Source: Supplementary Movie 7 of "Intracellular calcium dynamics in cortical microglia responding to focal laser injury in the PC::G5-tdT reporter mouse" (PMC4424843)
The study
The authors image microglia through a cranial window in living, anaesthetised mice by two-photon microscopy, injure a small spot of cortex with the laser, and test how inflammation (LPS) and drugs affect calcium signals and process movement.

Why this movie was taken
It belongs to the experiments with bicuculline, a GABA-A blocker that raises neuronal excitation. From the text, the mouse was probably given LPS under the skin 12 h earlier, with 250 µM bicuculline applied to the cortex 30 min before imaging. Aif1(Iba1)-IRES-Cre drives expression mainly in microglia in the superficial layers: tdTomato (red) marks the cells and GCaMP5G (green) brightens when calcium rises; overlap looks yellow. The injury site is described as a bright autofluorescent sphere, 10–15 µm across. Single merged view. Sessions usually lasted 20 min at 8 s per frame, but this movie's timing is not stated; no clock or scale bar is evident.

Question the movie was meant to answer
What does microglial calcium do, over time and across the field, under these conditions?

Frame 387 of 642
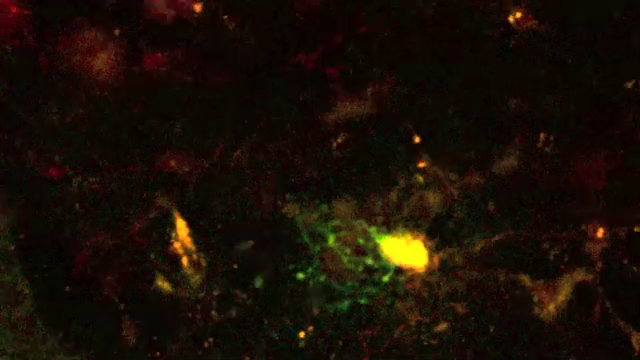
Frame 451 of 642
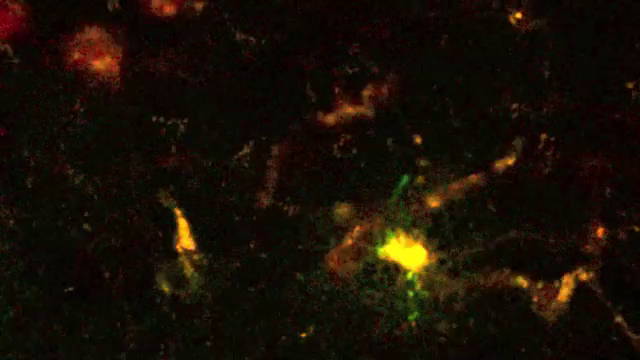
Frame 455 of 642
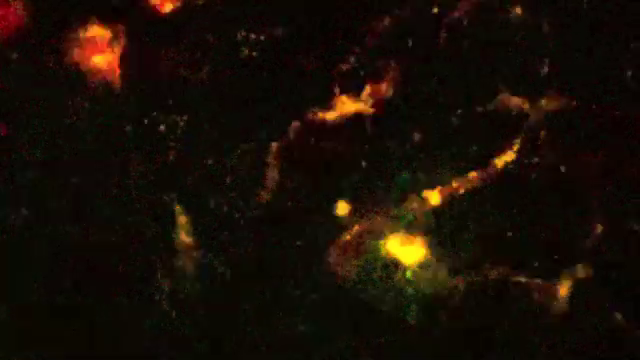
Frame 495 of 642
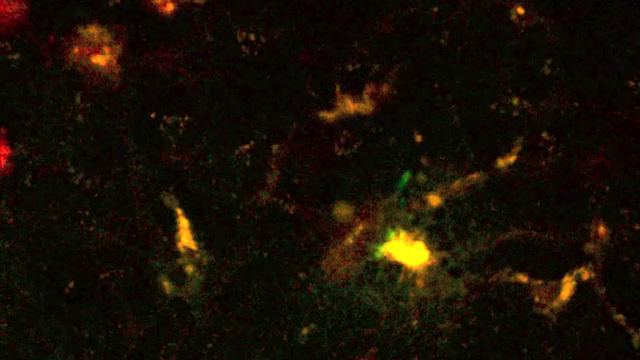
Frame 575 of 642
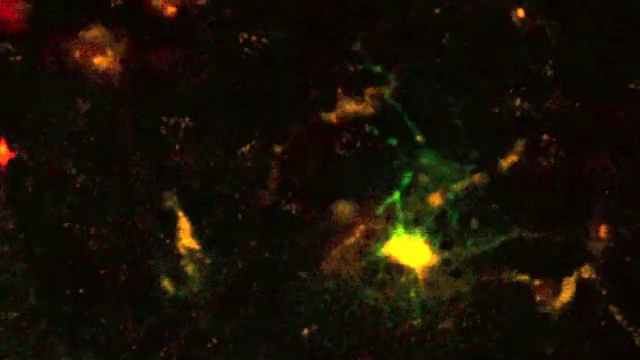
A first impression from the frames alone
Calcium passes between neighbouring domains around the wound, with little overlap at first. Seen: the mesh facing the elongated cell fires first (365-405) and is fading as the second arbor lights (from about 407). The flank away from the second arbor joins around 421 and 443-451, the second arbor returns near 503 and 571, and the forked cell's neighbour fires last (579-604). Each domain has fairly sharp limits. All follow process arrival on their own flank, and the last flank to be reached is also the last to fire. Inference: each cell may have its own delay from contact to calcium rise, or a signal may pass from cell to cell around the wound. The review cited earlier describes synchronous transients after LPS and bicuculline, so staggered firing here needs explanation.

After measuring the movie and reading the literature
Immune cell patches around a wound flash separately
In one recording of mouse cortex, four patches of microglial processes around a laser wound first brightened with calcium at different times over about 6.5 minutes, but one wound with 8 events cannot show whether they signal to each other.

The tests that would settle this, order and arrival across many wounds, cell identity in depth, and blockers, cannot be run here. What follows is one wound with four patches and 8 onsets. This version corrects errors in my first: the count of onsets, the arrival times and the direction of spread.

Microglia send processes to a laser wound and later show calcium rises. The staggering is real here: 4 of 4 patches have different first onsets, at 11.33, 12.53, 12.93 and 17.87 min. The first three occur in a stable focal plane with flat red, so focus and bleaching do not make their order.

The turn-taking is looser than the reader thought. The first patch is at 79% of peak when the second starts. The second and third overlap. The first fires again in the same scan as the third, and the second patch's last event leads the fourth patch by 8 s. Borders are sharp in 2 of 6 pairs (area overlap below 3%); the others overlap by 12-26%.

Arrival is the weak point. Half-rise falls at the first scan after a lost plane on all four flanks. Red peaks and line fits both put the second patch's flank before the first's, although it fires later. They disagree on the rest: the first patch is reached at 9.9 or 11.4 min, the last at 11.7 or 15.9. One common delay is therefore unlikely, but each cell having its own delay remains possible.

Nor is a signal from cell to cell shown. Two of 23 onset pairs fall within 8 s against one expected by chance (P=0.24), a test with little power. Gaps of 24 s to 5 min are long beside a 10 um/s wave in culture, but a slow relay is not excluded. The direction of spread does not help: one of 8 events starts in the outer arbor.

Among 4 other movies, Movie 3 also shows cells firing at different times, in areas I partly selected by time. Movie 6 is synchronous; two are not testable.

The paper reports coordinated transients in adjacent cells, calls them synchronized and links them to a tremor, and plots scattered latencies. In the movie, three first onsets precede the tremor at 14.0 min.

I conclude that the patches fire with individual timing and no demonstrated coupling (about 60%). Timing is seen; cause, coupling and one cell per patch are untested.

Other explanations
1. Same fixed delay from contact in every cell: about 5%. For: N, and by red peak also W and E, fire after red reaches their flank. Against: delays differ by either measure (N 3.6 min; W 1.4 by peak or about 0 by fit; E about 6 or about 2), and N is reached before W but fires after it. All rest on poorly resolved arrivals.
2. Signal passed cell to cell: about 12%. For: W-N-S in 1.6 min; N3 then E in 8 s. Against: 72 s from W to N and about 5 min from S to E, while a patch fills in about 1-3 scans; waves in BV-2 culture run at 10.4 um/s. A slow relay is not excluded, and I did not measure where each event starts relative to its neighbour's border.
3. Shared network trigger or tremor: about 15%. For: W2/S2 at 13.73 min, just before the plane shift at 14.0; the legend links the wave to a tremor. Against: the first W, N and S onsets come 1.1-2.7 min before that shift and at least 2.5 min after the previous loss of plane.
4. Focus, bleaching or display artefact for W-N-S: below 3% (stable plane, flat red). E at 17.87 min is in a less well matched plane (correlation about 0.88), so later onsets are less secure.
Direction of spread does not decide between these: W1 is brighter in the outer arbor one scan early (7.9 against 4.0), but N1's first scan is brightest nearer the wound (8.0 at 45-60 px against 1.4 at 75-95 px), N2 and N3 rise everywhere in one scan, and S is brightest near the wound. Outer-first holds in 1 of 8 events.

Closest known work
Nearest: PMC4424843, the source (opened): same movie, coordinated transients in adjacent cells and scattered per-cell latencies. Left as new: the onset order and gaps of four patches in this one wound, and that three of them fire before the tremor.
PMC5713335 (opened, passages): same group's review; synchronous transients within 20 s after LPS and bicuculline.
PMC7402678 (opened, passages): awake mice after kainate; whole-cell waves and wave-like activity in about 10% of sessions; not a laser wound.
PMC5553643 (opened, passages): BV-2 culture, injury-evoked cell-to-cell wave at 10.4 um/s.
PMC6386999 and PMC5519759: seen only in search lists.

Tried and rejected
Line-fit arrival: no result for S, poor ridge for E, and W differs from the red peak by 1.5 min. Half-rise arrival: tied on all flanks by the lost plane. Field-wide event detection: swamped by depth shifts. First overlap measure (N1/S1 82%), which counted areas still lit, replaced by difference maps. Automatic event lists in Movies 2, 6 and 8: many start-up events. 'Outer arbor first': rejected, 1 of 8 events.

